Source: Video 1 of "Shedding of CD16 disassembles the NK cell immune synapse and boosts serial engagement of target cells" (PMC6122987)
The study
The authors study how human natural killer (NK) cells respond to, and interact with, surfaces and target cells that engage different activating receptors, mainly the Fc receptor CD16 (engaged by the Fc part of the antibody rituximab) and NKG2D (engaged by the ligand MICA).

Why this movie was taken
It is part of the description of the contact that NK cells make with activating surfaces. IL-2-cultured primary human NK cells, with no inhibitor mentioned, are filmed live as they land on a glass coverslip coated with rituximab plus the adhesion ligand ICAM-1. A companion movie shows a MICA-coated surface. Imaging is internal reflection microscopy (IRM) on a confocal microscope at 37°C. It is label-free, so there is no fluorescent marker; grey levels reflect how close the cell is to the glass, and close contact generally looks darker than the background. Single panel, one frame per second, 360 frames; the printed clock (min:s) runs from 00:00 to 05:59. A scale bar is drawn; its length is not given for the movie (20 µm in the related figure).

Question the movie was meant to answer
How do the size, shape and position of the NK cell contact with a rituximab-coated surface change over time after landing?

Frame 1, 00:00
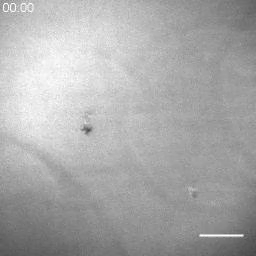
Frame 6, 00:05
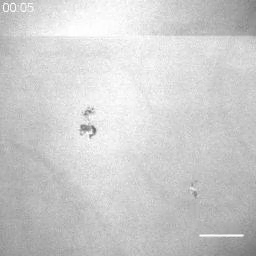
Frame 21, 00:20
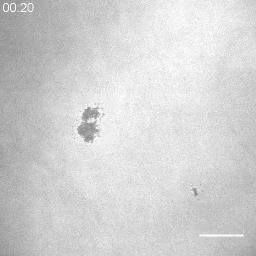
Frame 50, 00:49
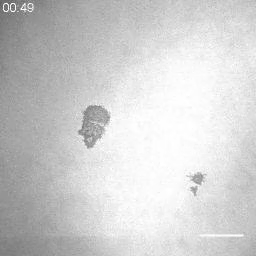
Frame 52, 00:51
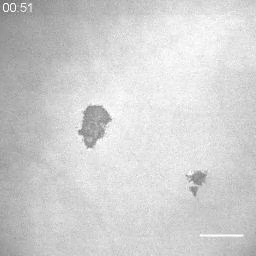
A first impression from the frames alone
The oldest foothold becomes the rear: cells polarise away from their first touch. Seen: the main cell touches first at one end and adds a second foothold later. The first-formed half turns mottled from about 00:30, tapers, and becomes the rear, while the later half leads. The second cell's original spot (00:00) ends as its trailing dots, and the patch added from 00:25-00:30 becomes the body. The fourth cell leaves its dot field, and the fifth its spiky remnant, close to where each first touched. The third cell's tail points back roughly to its landing area. Known: CD16 can be shed by ADAM17 after activation. Inference: contact age could set polarity, because the longest-engaged membrane loses CD16 or LFA-1 grip first while fresh ligand supports the front. A simpler explanation is geometric: any cell that leaves must leave its landing site behind, and a first touch may be off-centre under the body. The informative part is the ordering inside the main and second contacts before they travelled.

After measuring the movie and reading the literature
Crawling killer cells leave their landing spot behind
All five natural killer cells whose landing could be seen crawled off their first contact spot, but when their contacts were only a quarter grown that spot pointed to within 45 degrees of the later direction in none of the five, so the film does not show that the oldest contact decides which end becomes the rear.

The decisive tests come first. The lead needs first touch to predict the rear before a cell travels. With the reference frame set by rule, the first-touch vector lay within 45 degrees of later travel in 0 of 5 cells when the contact had a quarter of its area, 2 of 5 at half, and 4 of 5 at three quarters or more. It also needs the oldest membrane to be released first. That was clear in 2 of 5 cells and reversed in one, and in none of five did the real age map beat 95% of rotated copies. Body position, receptor density and inhibitor tests cannot be run from these files.

What is seen. NK cells land on rituximab plus ICAM-1, spread, and leave their first-touch site, in 5 of 5 cells whose landing is in view. The main cell has two feet; the lower is ahead, but by seconds, and contact predates the movie. Its lower half tapers and is lost, but its mottling fades by frame 62, before it goes. Travel is 43-63 degrees off the axis between its feet. The second cell is the best case: three zones are lost in the order formed. Even there the second patch does not lead but becomes the rear, and the cell turns by about 75 degrees. The fourth and fifth cells first touch near the centre of their early contacts, so the touch names no rear.

What speaks for the lead. The mean cosine is positive at every reference, including the earliest (0.44, p 0.084, five cells). A weak bias is not excluded. A persistent walk with no age rule gives similar values (a rough illustration).

Cause, untested here. CD16 and LFA-1 are not imaged. Asymmetric spreading and migration need only LFA-1 ligation (PMC2707003), and cells on ICAM-1 alone move and are not slowed by TAPI-0. Fig. S5 shows CD16 also falls on MICA, where cells stay put, so CD16 loss is not sufficient, although that is a whole-cell measure at one hour.

In print. Fig. 6C colours this movie by time, with early contact at one end of the main track, and the text describes tails, motility and MICA cells staying at the landing point. First touch is not related to rear. Release of LFA-1 adhesions at the rear, with trails, is known in T cells (PMC2994845). Video 2 offers no landing-then-leaving event.

Best account: asymmetric spreading, then crawling, with the landing spot inevitably behind. What remains new is ordered zone loss in one cell of five.

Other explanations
1. Off-centre body over the first touch (about 10%). For: C1 and C2 begin as eccentric separate feet (offsets 0.52 and 2.08 radii at 25% area). Against: C2 turns ~75 deg; C4 and C5 start near-central. Needs brightfield; cannot be run here.
2. Contact age sets the rear through local loss of CD16 or LFA-1 grip (about 5%). For: C2's ordered zones; positive mean cosine; oldest tercile lost first in C1 and C4. Against: 0 of 5 aligned at 25% area; 0 of 5 beat the rotation null at 5%; C5 reversed; feet in C1 differ by seconds; Fig. S5 G-K shows CD16 also falls on MICA, at least as much as on rituximab, where cells stay put, so CD16 loss is not sufficient (measured at 1 h over whole cells, so a local early effect is not excluded). Receptors were not imaged.
3. Cell-cell contact steering C2 and C5 (about 5%, those cells only). For: they meet around f206-226. Against: C2 had turned by f124.
4. Display or focus artefact: rejected for shapes and tracks; contributes to the mottling time course at f51-53.

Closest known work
Nearest: PMC6122987 (source, opened): same movie, Fig. 6C plots cells leaving the landing area; no contact-age or polarity analysis.
- PMC2707003 (opened, passages): NK cells spread asymmetrically and migrate on LFA-1 ligand, followed from first contact; NKG2D gives symmetric arrest. Same: asymmetric spreading into migration. Differs: no test of first-touch site against rear in the passages read.
- PMC2994845 (opened, passages): T cells on ICAM-1 release LFA-1 adhesions at the trailing edge by calpain 2 and can leave trails. Same: rear release and trails. Differs: T cells already migrating.
- PMC5775504 (opened, passages): T-cell kinapse versus synapse. Differs: no landing-site polarity.
- PMC7049817 and PMC5863766: search openings only.
Left as new: only the ordered loss of three zones in one cell (C2).

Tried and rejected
- TESTS THE CLAIM NEEDS: (a) rule-based early first-touch vector against travel: run, 0 of 5 at 25% area; (b) age against loss with rotation null: run, 0 of 5 at 5%; (c) body position by brightfield, (d) receptor density, (e) ADAM17 inhibitor or ICAM-1 alone under IRM: cannot be run from these files.
- C4 first touches in checks used stray pixels; redone in checks.
- A check stopped on an index error after C5; completed in a check.
- Hand-chosen references are superseded by the rule in a check. Late p values (0.003-0.005) were not taken as evidence because the centroid has already moved.
- Cells entering at the left and top edges were not tested: landing out of view.
- Duplicate frames: none.

